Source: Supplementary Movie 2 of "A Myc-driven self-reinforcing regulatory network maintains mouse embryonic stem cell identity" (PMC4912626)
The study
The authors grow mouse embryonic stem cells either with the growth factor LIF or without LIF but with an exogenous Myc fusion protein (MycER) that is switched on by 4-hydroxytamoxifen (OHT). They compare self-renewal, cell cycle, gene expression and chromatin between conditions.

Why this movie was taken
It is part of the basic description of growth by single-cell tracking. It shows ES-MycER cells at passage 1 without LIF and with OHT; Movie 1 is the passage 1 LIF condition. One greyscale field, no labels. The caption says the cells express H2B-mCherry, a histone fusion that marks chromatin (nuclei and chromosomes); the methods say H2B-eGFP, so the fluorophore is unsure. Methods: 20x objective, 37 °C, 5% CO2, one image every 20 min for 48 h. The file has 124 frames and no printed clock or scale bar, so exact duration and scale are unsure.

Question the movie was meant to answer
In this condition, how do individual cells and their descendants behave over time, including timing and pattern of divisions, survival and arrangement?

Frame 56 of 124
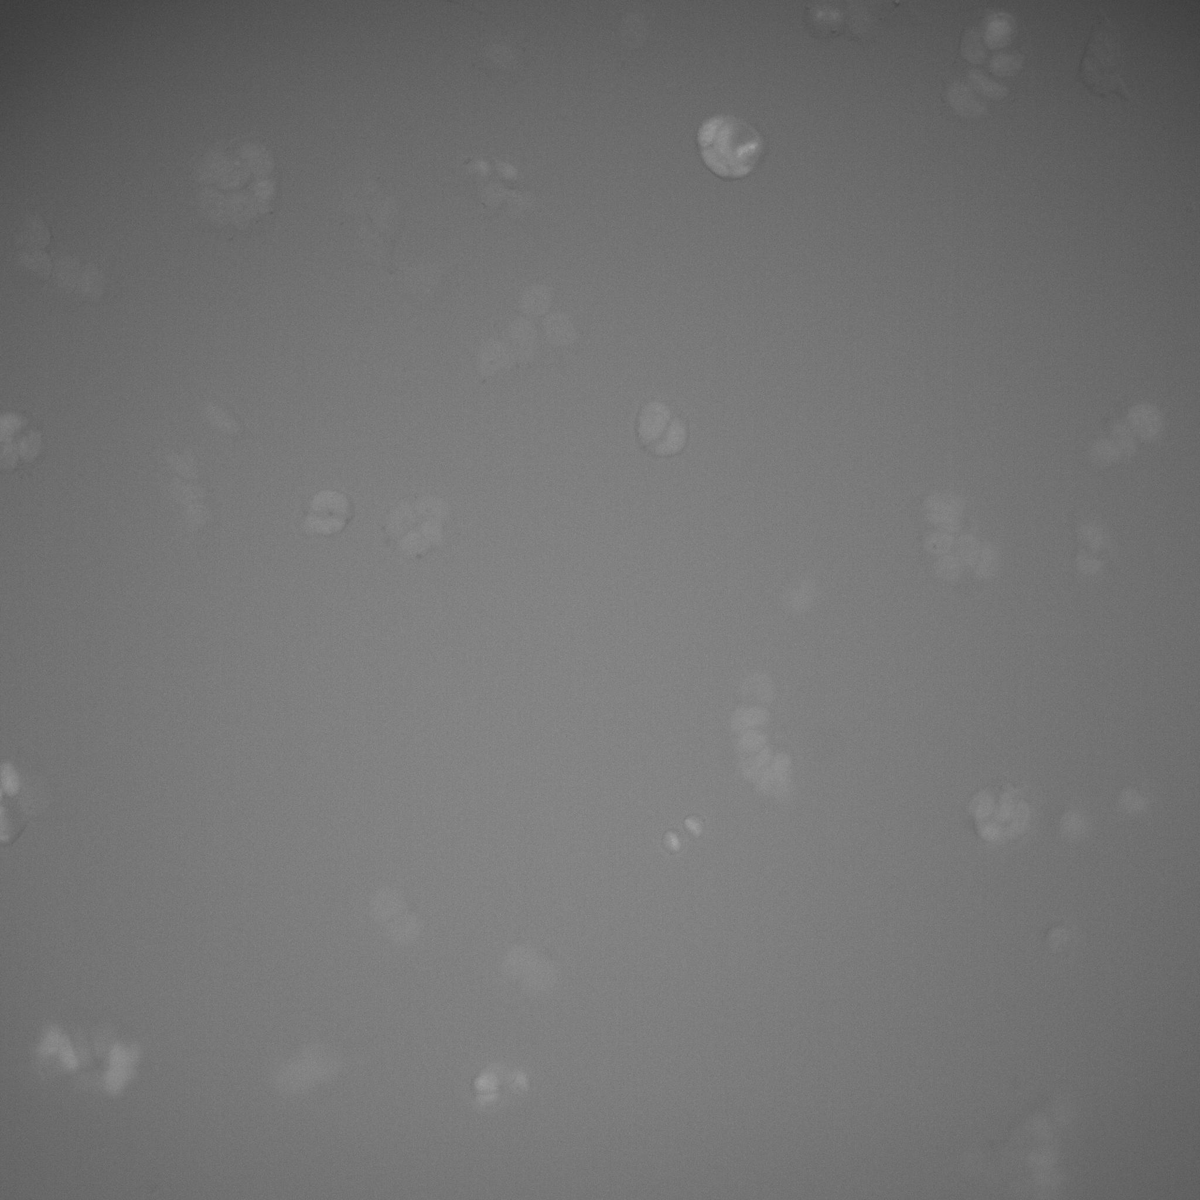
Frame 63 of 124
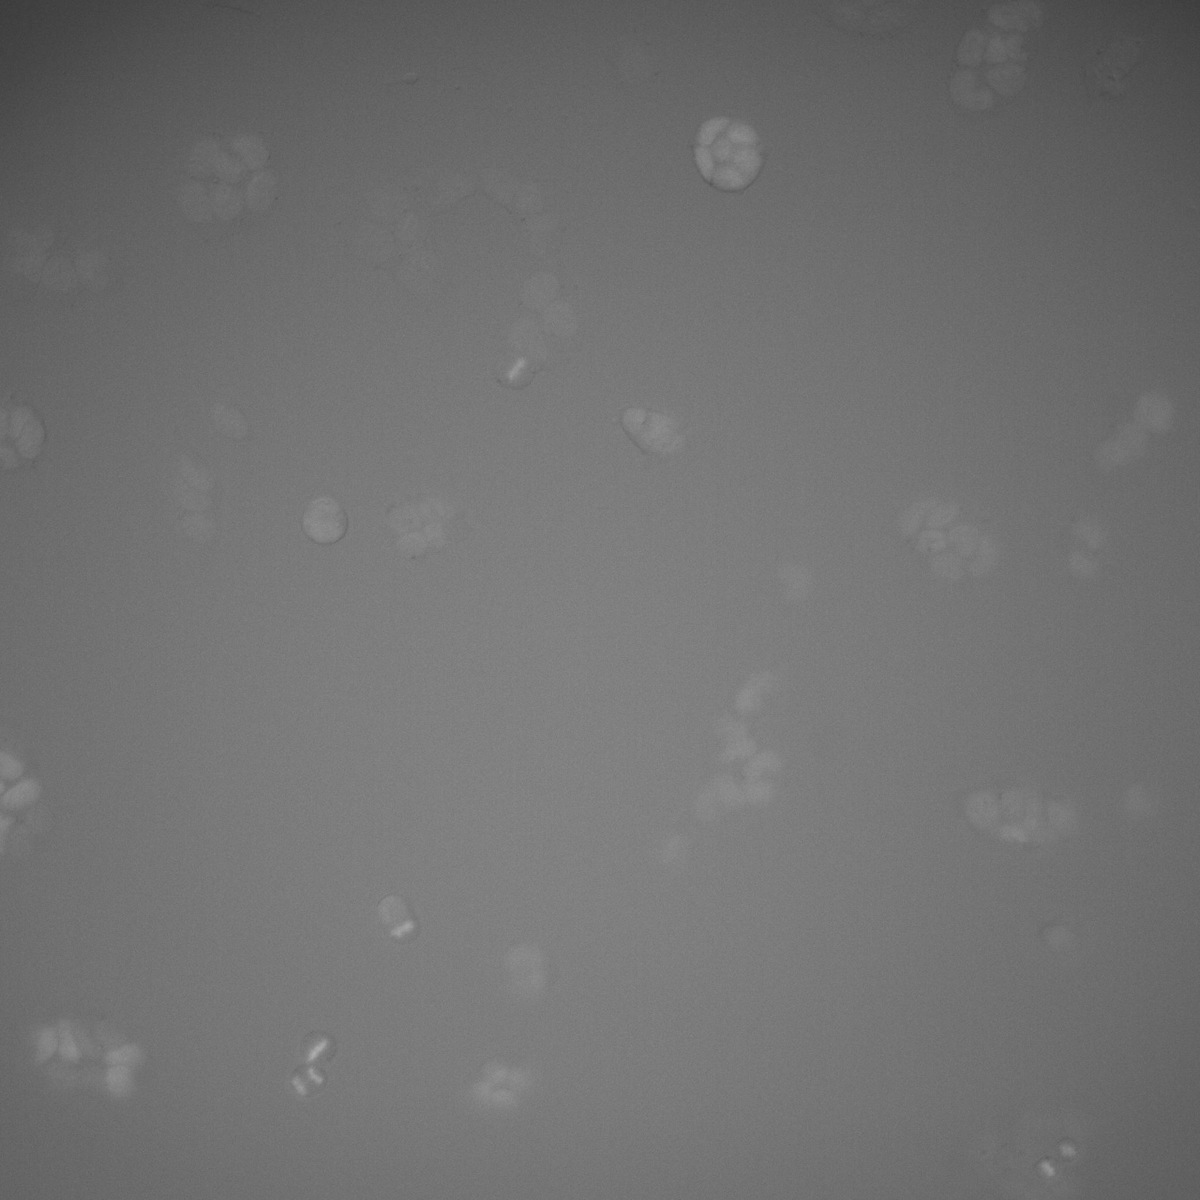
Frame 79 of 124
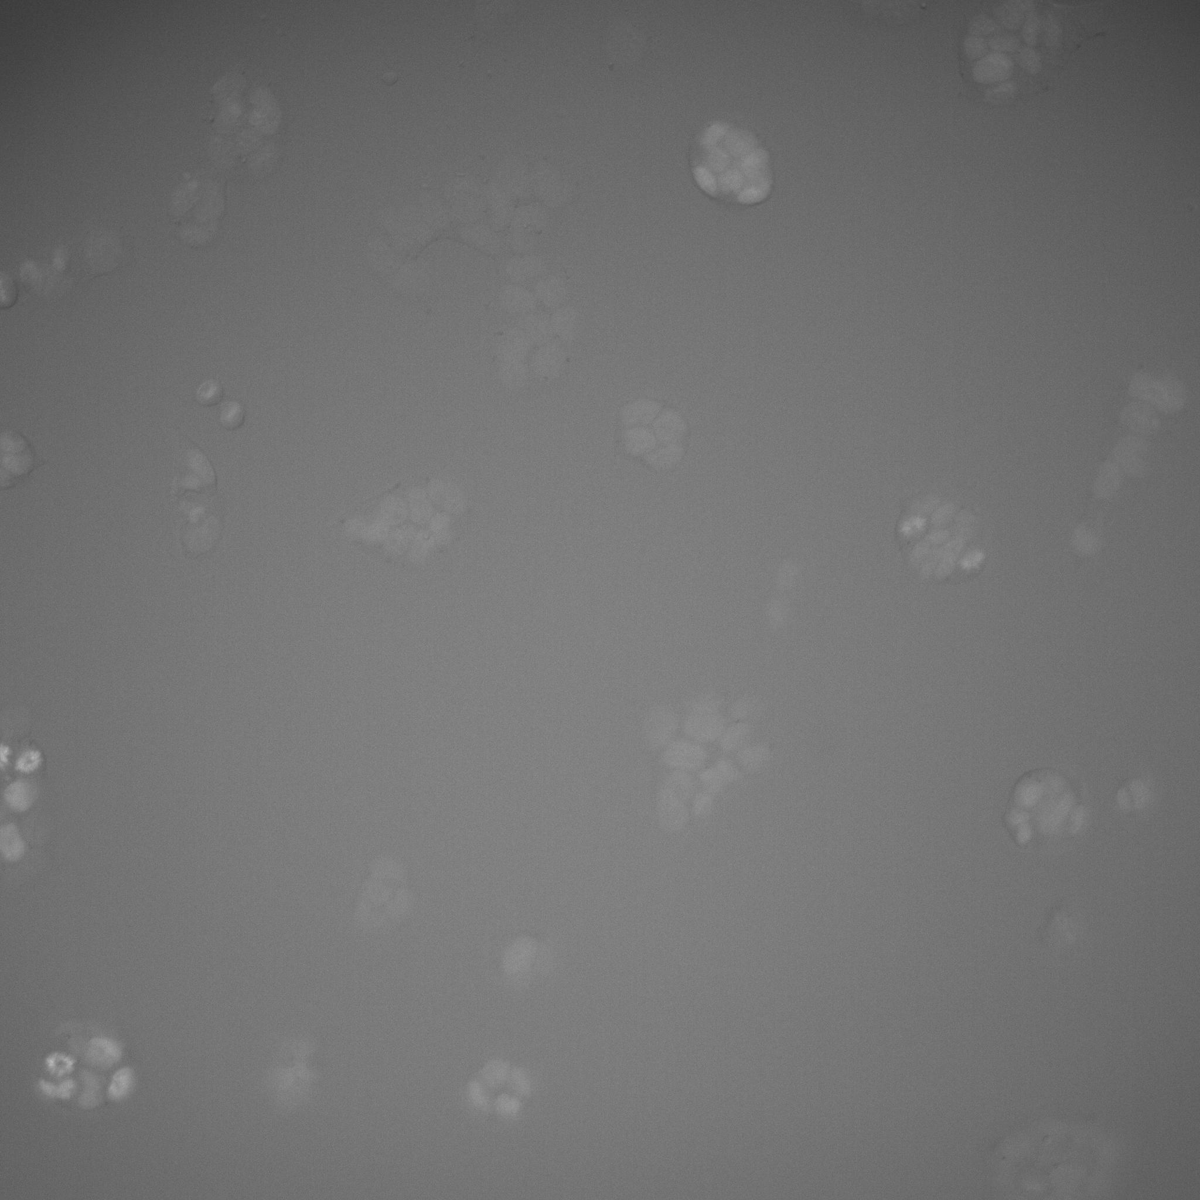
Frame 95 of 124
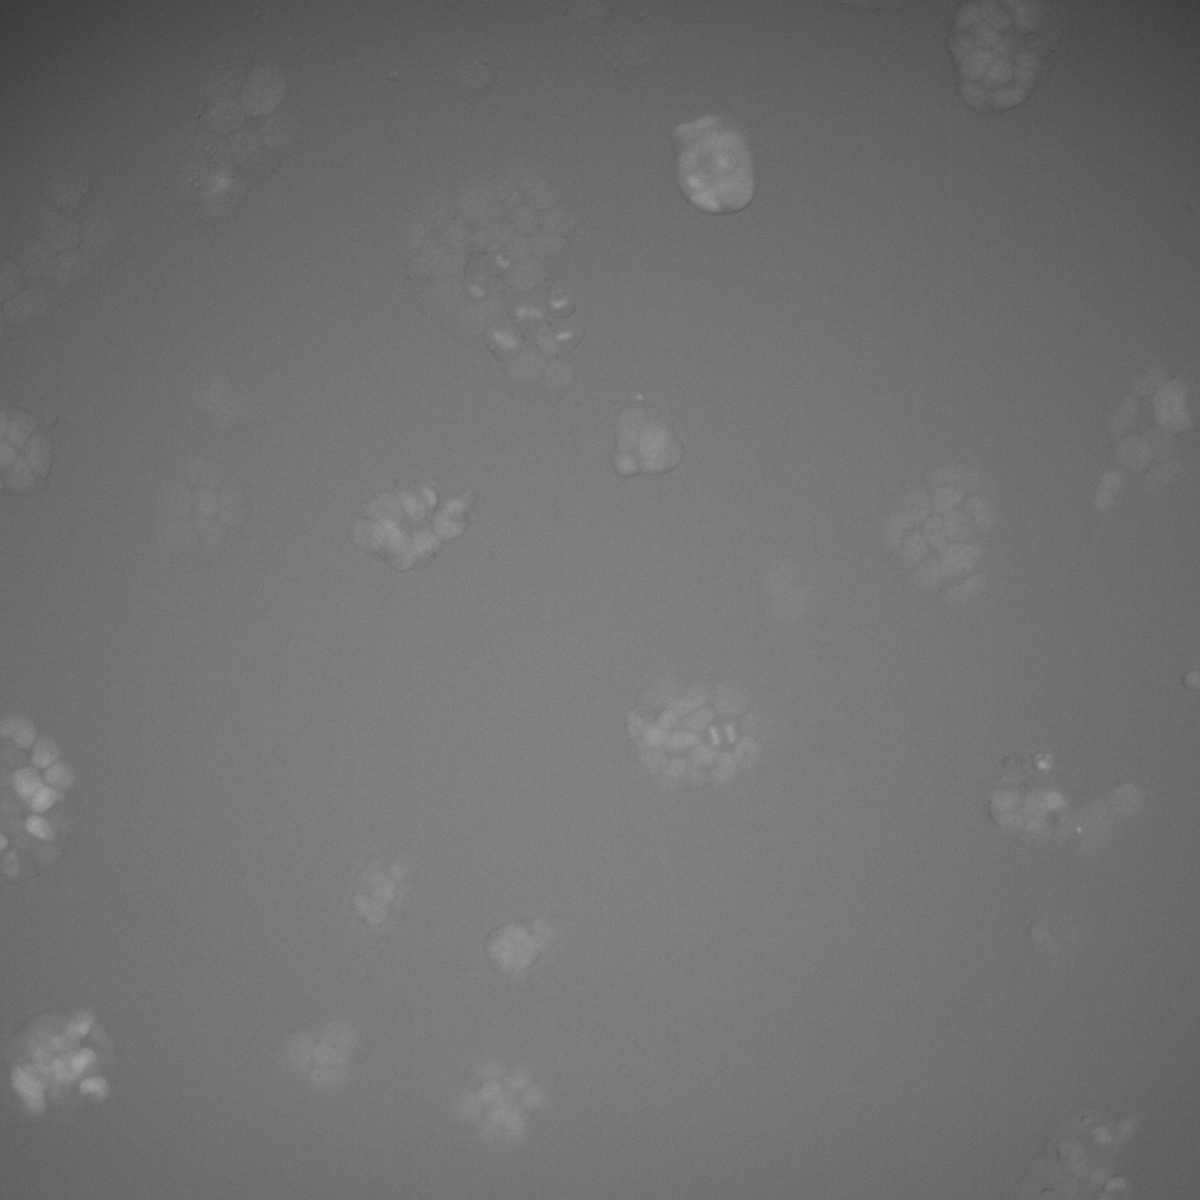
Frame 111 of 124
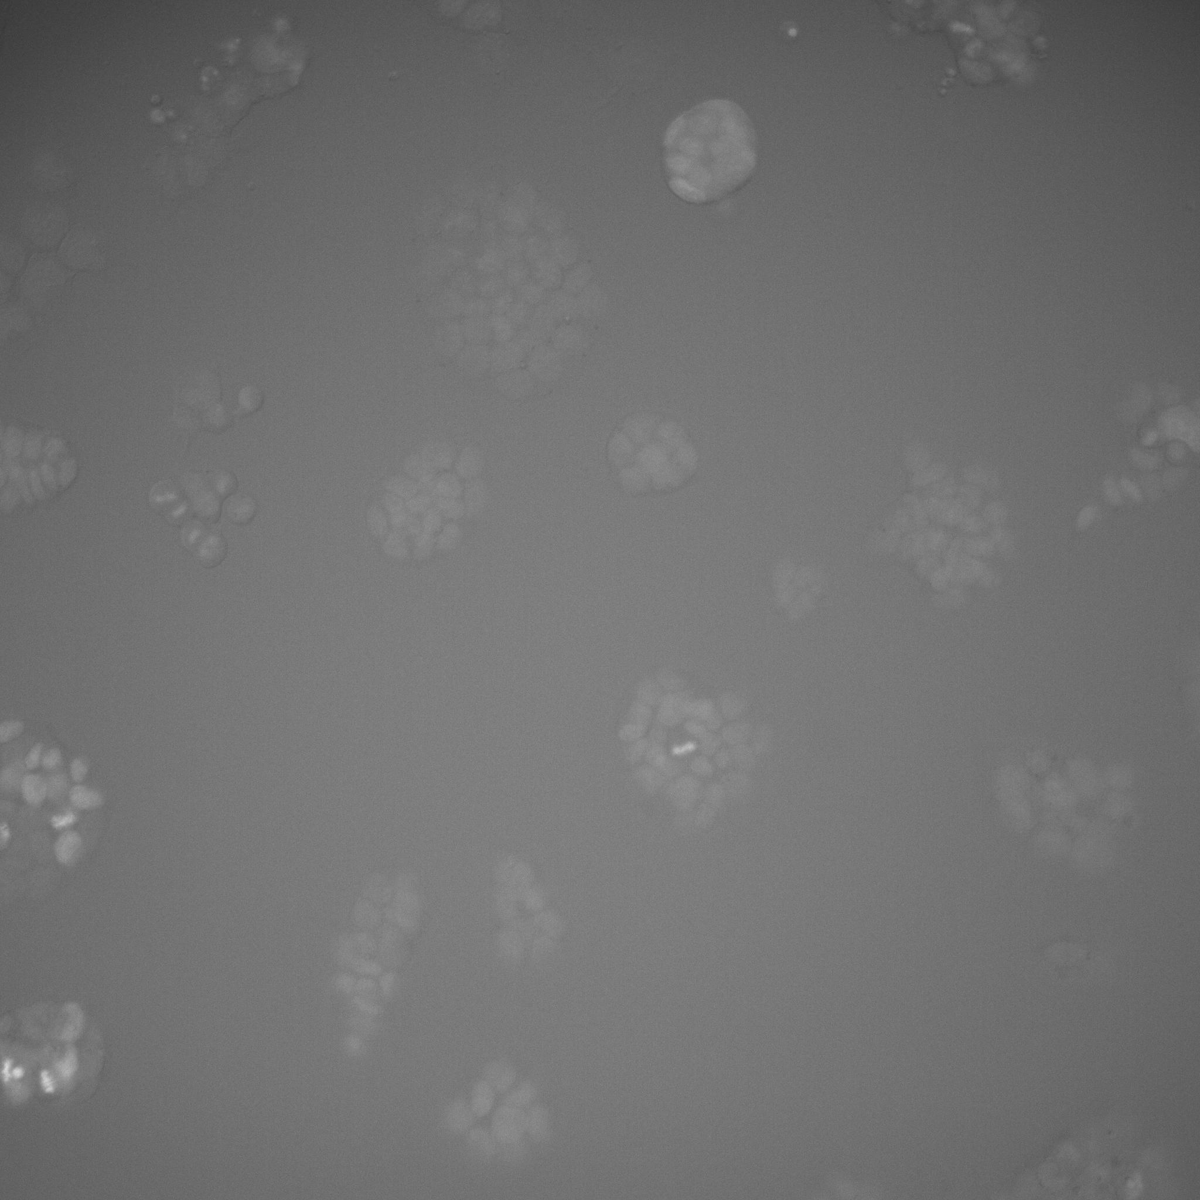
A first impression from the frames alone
Neighbouring colonies stay apart for hours, then fuse when cells in one of them divide. The two top clusters sit close together without merging from the first frame to about frame 43 (about 14 h at 20 min per frame). At frame 46 a row containing condensed chromatin spans the gap, and by frame 50 there is one compact colony. The two left-of-centre doublets keep their gap through frame 64 and are joined by frame 67, just after the leftmost doublet's remaining cell divides. The lower-left cluster holds condensed chromatin in frames 99 and 106 and is part of a column with its neighbour by frame 109. Mitosis is usually described as loosening contacts; here it may also be the moment when contact is made, because rounding or daughter respreading pushes a cell across the gap and cadherin then pulls the colonies together. The link is inferred: late in the film mitoses are so frequent that chance overlap is possible, so the early top fusion is the strongest case.

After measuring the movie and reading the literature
Stem-cell colonies merge; division is not shown as trigger
Small mouse stem-cell colonies that sit apart for hours do join suddenly, sometimes beside a dividing cell, but in five movies joinings were no more frequent when a division was detected, so these data give no support for division as a general trigger.

First, what could not be tested: only nuclei are labelled, so membrane contact is unseen; mitosis was scored per colony, not in the facing cell; no division block or cadherin blockade is possible. Cause and mechanism are therefore untested. What could be tested came out without support for the claim.

Mouse embryonic stem cells grow as tight islands, and islands that start close often become one. The first reader saw three joinings in the Myc movie and proposed that division brings the islands into contact. All 3 joinings are real, but only 1 of 3 is cleanly coincident with a mitosis: the left-of-centre pair, metaphase at frame 65, joined at 67. In the top pair, offered as strongest, the nucleus spanning the gap at frame 46 looks like interphase and the condensed chromosomes are in the far cell; both members had divided earlier without joining, although the gap narrowed after the second division. The left-of-centre pair also had mitoses at frames 43-46 and 59-60 without joining. The lower-left pair closes gradually from frame 99, with a last jump during mitosis. Two further colonies touch at frame 42 with smooth nuclei and condense only afterwards.

Across the five movies, 14 of 34 fusions had a mitosis signal near contact; matched objects predict 16.2. Fusion followed in 9 of 252 pair-frames with mitosis and 30 of 657 without (RR 0.78, cluster-bootstrap 95% 0.30-1.60); after non-blind curation, 5 of 248 and 18 of 645 (RR 0.72, 0.15-1.80). Condensed chromatin shows no peak at contact. Fusions without visible division also occur in LIF and passage-9 movies.

Against this reading: counting the first fused frame too gives RR 1.45 (0.70-2.84), biased upward by the larger fused object, and 1.02 (0.32-2.55) after curation. The main movie leans toward the claim (6 of 9 against 4.3 expected, P=0.21). About a third of sampled detector positives are doubtful. A modest effect is not excluded. Mitosis makes the nuclear gap jitter more, mostly by opening it.

The source paper uses these movies for division timing, symmetry and death. Figs 1 and 6 and Supplementary Figs 1 and 8 show endpoints and lineage trees, not merging. Contact by migration or division, and colony merging, are described for human embryonic stem cells (PMC4110749, PMC6814789). Verdict: ordinary colony merging, with coincident mitoses expected because cells divide often; the mitosis trigger is not supported.

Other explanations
R1: Mitotic rounding or daughter respreading makes contact, as a modest general contributor or in single cases: ~15%; as the usual trigger: under 5%. For: main f65-67; movie 3 f11-14, daughter separates toward its neighbour; movie 3 f93-95 and movie 5 f36-37. Against: null, hazard and timing tests; three earlier mitotic episodes plus one in the two named pairs without fusion (top f1-3, f27-28; left-of-centre f43-46, f59-60).
R2: Contact first, mitosis follows: ~5%. For: main f42 and f46. Against: condensed frequency after contact does not rise (0.29, 0.18, 0.15, 0.15, 0.09 at +1..+5).
R3: Projection, focus or segmentation artefact: ~3% for the three named cases, which stay joined and compact. It does contaminate the automated set (debris, crowding, same-cluster cells: movie 1 f58, movie 3 f24, f117).
R4: Mitosis increases movement without net approach: |step| >=10 px in 37% vs 24% of non-fusing pair-frames (P=2e-6 without correction for repeated frames), but opening (27% vs 12%), not closing (11% vs 12%). Confounded by the shrinking mitotic nucleus.

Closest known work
Nearest opened: PMC4110749 (passages), human ES time-lapse. Same: contact is gained either by dividing beside a sister or by migrating to a non-sister; a colony from merged progeny is tracked; contact goes with more division. Differs: human cells, no test of mitosis timing against merging.
PMC6814789 (opened, passages): hESC colony merging modelled from proximity, growth and migration. Same: neighbouring colonies merge. Differs: no mitosis trigger.
Not opened, search openings only: PMC5428844 (hESC random walk), PMC1762325 (E-cadherin holds mouse ES colonies), PMC7132200 (mitotic rounding lowers E-cadherin in Drosophila).
Left as new: only a null result, the mitosis-versus-fusion timing test in mouse ES colonies. Searches in checks returned no paper on mitosis-triggered colony fusion; they match titles and abstracts only.

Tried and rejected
First segmentation gave no output, rerun at half resolution; candidate script crashed, fixed. Raw candidates held many same-cluster re-merges, so pairs had to be separate for 8 frames with gap >=12 px and median >=20 px; this rule and the 1.6x mitosis cut-off were my choices and not varied. Movie 4 alone 0/66 vs 9/138 (P=0.03, opposite direction, uncorrected for five tests); gap 20-50 px 4/212 vs 12/557. Naive interval 0.38-1.62 replaced by bootstrap 0.30-1.60: the earlier report said naive intervals were 'too narrow if anything', which the bootstrap confirms slightly. Curation removed 16 of 39 merges, 4 of 9 with and 12 of 30 without mitosis; some removed ones (main f61, f73, f113; movie 1 f54, f76, f83, f113; movie 4 f13) were never viewed individually, and three of those had mitosis. Curation was not blind; movie 1 f60 is counted twice in the kept 23. Contact-then-mitosis tested, not found. Detector controls: peak 13 to 26-29, 6 to 16, and 5 to 23-28 in the three named cases.

